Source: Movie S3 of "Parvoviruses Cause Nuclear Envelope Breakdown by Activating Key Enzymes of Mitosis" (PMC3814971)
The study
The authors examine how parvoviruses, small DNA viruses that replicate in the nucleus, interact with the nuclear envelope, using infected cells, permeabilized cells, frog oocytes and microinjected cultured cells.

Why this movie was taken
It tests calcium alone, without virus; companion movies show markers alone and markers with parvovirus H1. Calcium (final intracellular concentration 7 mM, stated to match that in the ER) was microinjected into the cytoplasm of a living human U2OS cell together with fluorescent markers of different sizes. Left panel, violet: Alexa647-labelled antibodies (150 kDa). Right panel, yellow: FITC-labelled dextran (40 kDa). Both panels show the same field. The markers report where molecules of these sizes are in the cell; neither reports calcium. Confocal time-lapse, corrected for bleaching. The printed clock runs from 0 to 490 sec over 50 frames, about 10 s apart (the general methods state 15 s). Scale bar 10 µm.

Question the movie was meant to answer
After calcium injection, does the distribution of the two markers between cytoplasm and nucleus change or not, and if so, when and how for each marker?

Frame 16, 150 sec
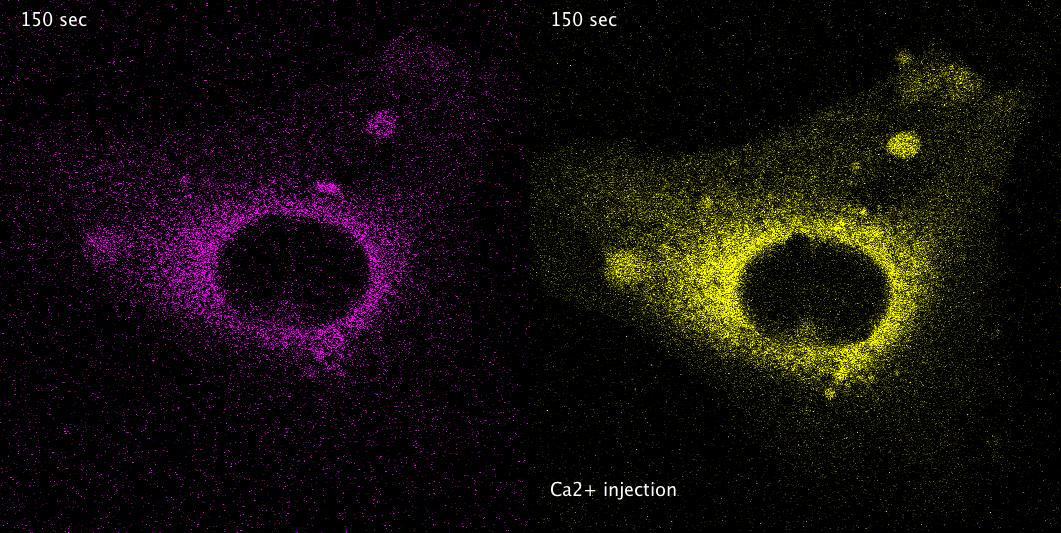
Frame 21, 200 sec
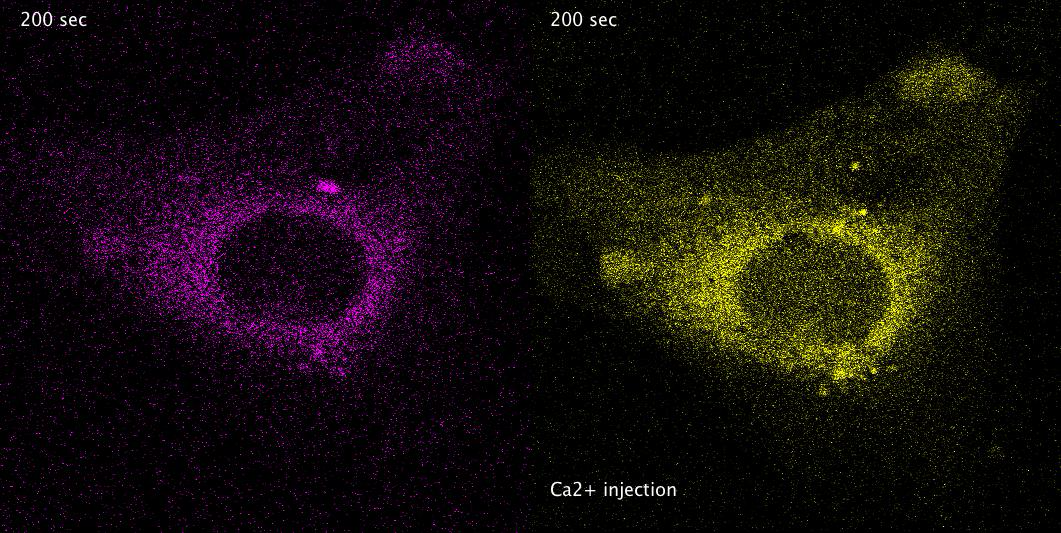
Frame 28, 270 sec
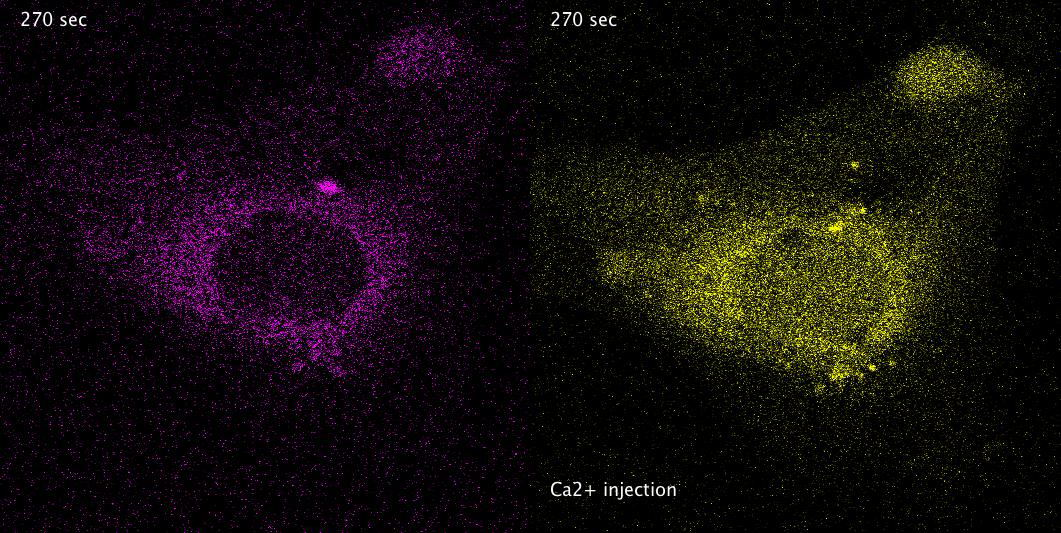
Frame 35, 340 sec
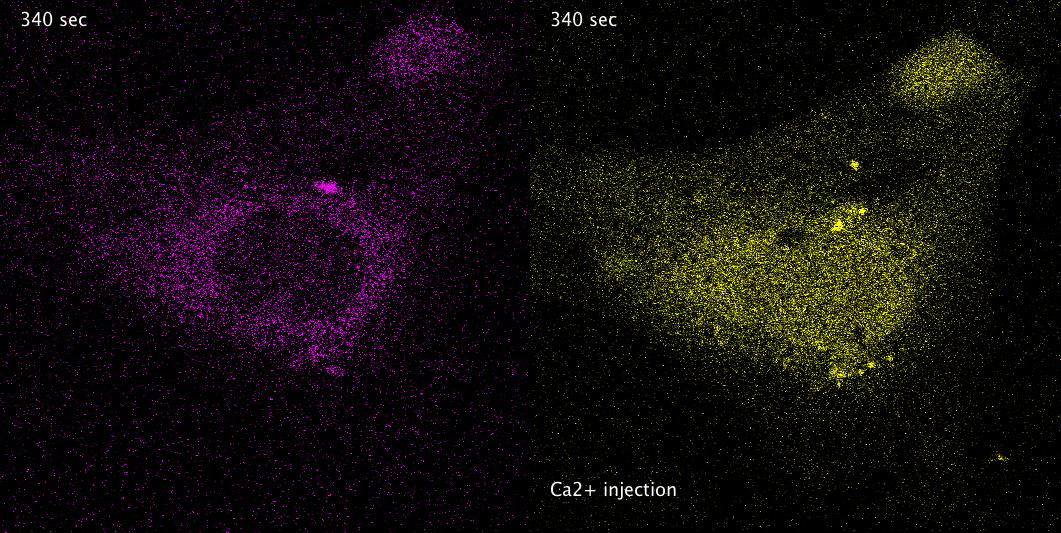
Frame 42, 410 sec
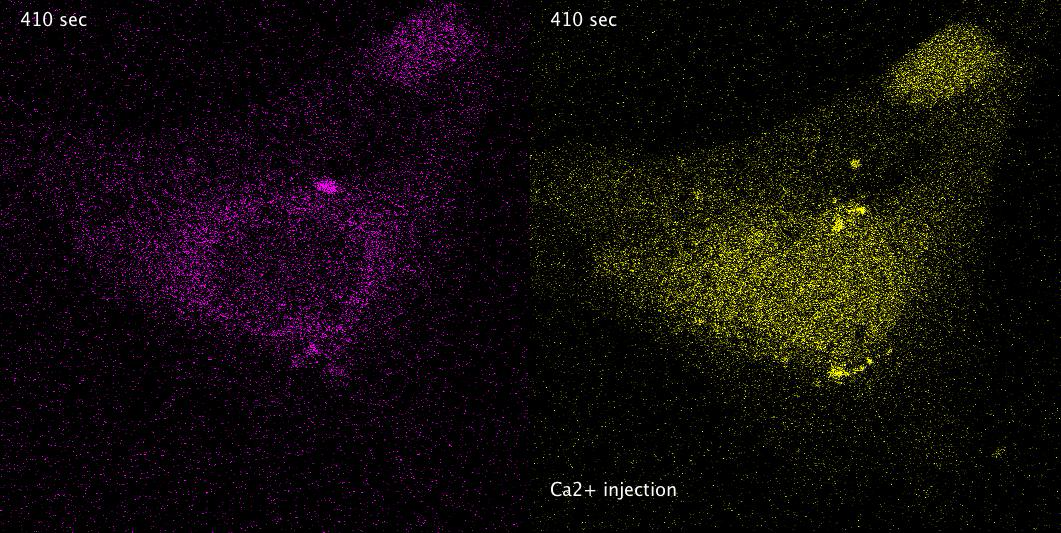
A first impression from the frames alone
A marker-poor notch forms at the nuclear edge before the barrier fails and never fills. Seen: the smooth border gains a dark notch by about 110-140 s, some 30-60 s before dextran enters. Once the nucleus fills, the notch remains a separate dextran-poor patch to the end, less clearly so in antibody. Inference: it could be an intact vesicle, swollen perinuclear space or ER, or an envelope bud that stayed sealed. The notes did not consider a bulge filled by a nucleolus or dense chromatin, which could exclude markers before and after opening. Because it appears first, it may be an early structural step toward opening.

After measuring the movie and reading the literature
Sealed dark pocket beside nucleus outlasts barrier failure
In one calcium-injected cell a pocket that both dyes cannot enter forms at the nuclear edge before dye floods the nucleus and stays unfilled to the end, but in the one virus-injected cell the pocket comes with or just after dye entry and in the one control cell a similar void grows with no dye entry, so it is probably a swollen membrane compartment and has not been shown to help open the nucleus.

Counts first: one calcium cell, one virus cell, one marker-only cell. A dye-excluding pocket or void at or beside the nucleus is seen in all three. The order 'pocket before entry' is seen in 1 of the 2 cells that opened. No label for membrane, lumen, lamin or DNA exists, so identity and mechanism are untested.

In the calcium cell the upper nuclear border develops a notch while dextran is still excluded. It can be made out by eye from about frame 11, and an ellipse fit puts its start at 90-100 s. That early start is not secure: a model-free comparison with neighbouring rim gives only a noise-sized bump until frames 16-18, when it becomes the largest of 120 angles in dextran and second in antibody. Dextran enters between 170 and 180 s. The lead is therefore secure for 20-30 s and only suggested for up to 80-90 s. Meanwhile the nuclear section shrinks by 6-15%, and the flanks retract more than the notch advances, so part of the shape is retraction.

After opening the pocket persists to the last frame. Its dextran stays at about 0.25-0.45 of the nuclear level and its area goes from 7.2 to 9.3 µm2. In antibody it is clearly below cytoplasm (0.34) but only weakly below nucleus (0.70 +/- 0.22). A second, smaller spot emerges at the lower right as the nucleus fills.

The virus cell forms a similar pocket, but dextran is already rising one frame before any bump, and antibody entry and bump share a frame. A lead below the 15 s interval cannot be excluded. In the marker-only cell a void beside the nucleus grows and darkens in both channels without sudden entry. Such voids are thus not specific to calcium and not sufficient for opening.

The favoured reading is swollen perinuclear space or ER, or a vacuole against the envelope; a chromatin or nucleolar bulge, or an organelle entering the plane, remains possible. No distinct precursor was found outside the rim in frames 1-9, but the cytoplasm is mottled.

The paper reports sudden influx and whole-compartment curves; no passage or figure examined shows the pocket. Perinuclear ballooning after calcium disturbance is known from EM, and blebs usually preceding rupture from live imaging. What remains new is small: a live view, in two single cells, of a pocket that stays unfilled through barrier loss.

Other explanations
(1) Bulge of chromatin or nucleolus: about 18%. For: continuous with the dark nucleus before entry, straddles the outline, antibody hardly below nucleus in some bins. Against: dextran lower than anywhere in the filled nucleus except the second edge spot; grows after opening; no DNA label. (2) Organelle drifting or pushed into the plane: about 12%. Tested in a check: no distinct dark spot outside the rim in the notch sector in frames 1-9 (0.59-0.61 of neighbours in dextran, where the upper half already reaches 0.42-0.56), but the cytoplasm is mottled enough that a small precursor is not excluded; one plane only. (3) Injection or illumination stress rather than calcium as the cause of swelling: compatible with the best explanation and favoured by the control void. (4) Retraction shoulder alone: under 5%; explains much of the early shape, as the flanks move in more than the notch moves out, but not an unfilled patch. (5) Noise or display artefact: under 3% for the late patch; higher for any onset claimed before frame 16.

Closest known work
Nearest opened: PMC12238333 (passages): thapsigargin, which raises cytosolic calcium, enlarges the perinuclear space with vacuolization by 10 min in fixed RBL-1 cells, also after a transient signal. Same: calcium disturbance and perinuclear swelling; differs: EM, other cells, no barrier test. Left as new: only a live record, in one calcium cell and one virus cell, of a dye-excluding pocket that persists through barrier loss. PMC13761373 (passages): over 80% of nuclear blebs form before rupture, under 20% after, about 10% never rupture (NLS-GFP); same question of order, but herniations over hours. PMC10264389 (passages): 12 h SERCA inhibition swells the outer nuclear membrane to about 120 nm; far smaller and slower. PMC9805091 (passages): parvovirus entry review, calcium model, no pocket in passages read. PMC7033103 (passages): giant ER vesicles from yeast preparations, not in living cells. Abstract only: PMC11069511 (hypotonic giant organelle vesicles, 3 to over 10 µm), PMC3377674 (ionomycin in starfish oocytes).

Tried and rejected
Against my reading: the model-free bump test does not secure onset before frame 16 and antibody adds nothing before then; antibody notch/nucleus is near 1 in some bins; the virus pocket does not lead; the control void grows without entry. My earlier statements 'lead 80-90 s' and 'outside the original outline' are narrowed accordingly. Unusable: virus nuclear area and marker-only void areas that merged with the nucleus. In the control radius measurement the centre is clipped by the search window in frames 1-11 and the early cytoplasm is near saturation, so its growth is shown best by the images and by darkening in both channels. Untestable here: frequency across cells, z-position, membrane and DNA labels.

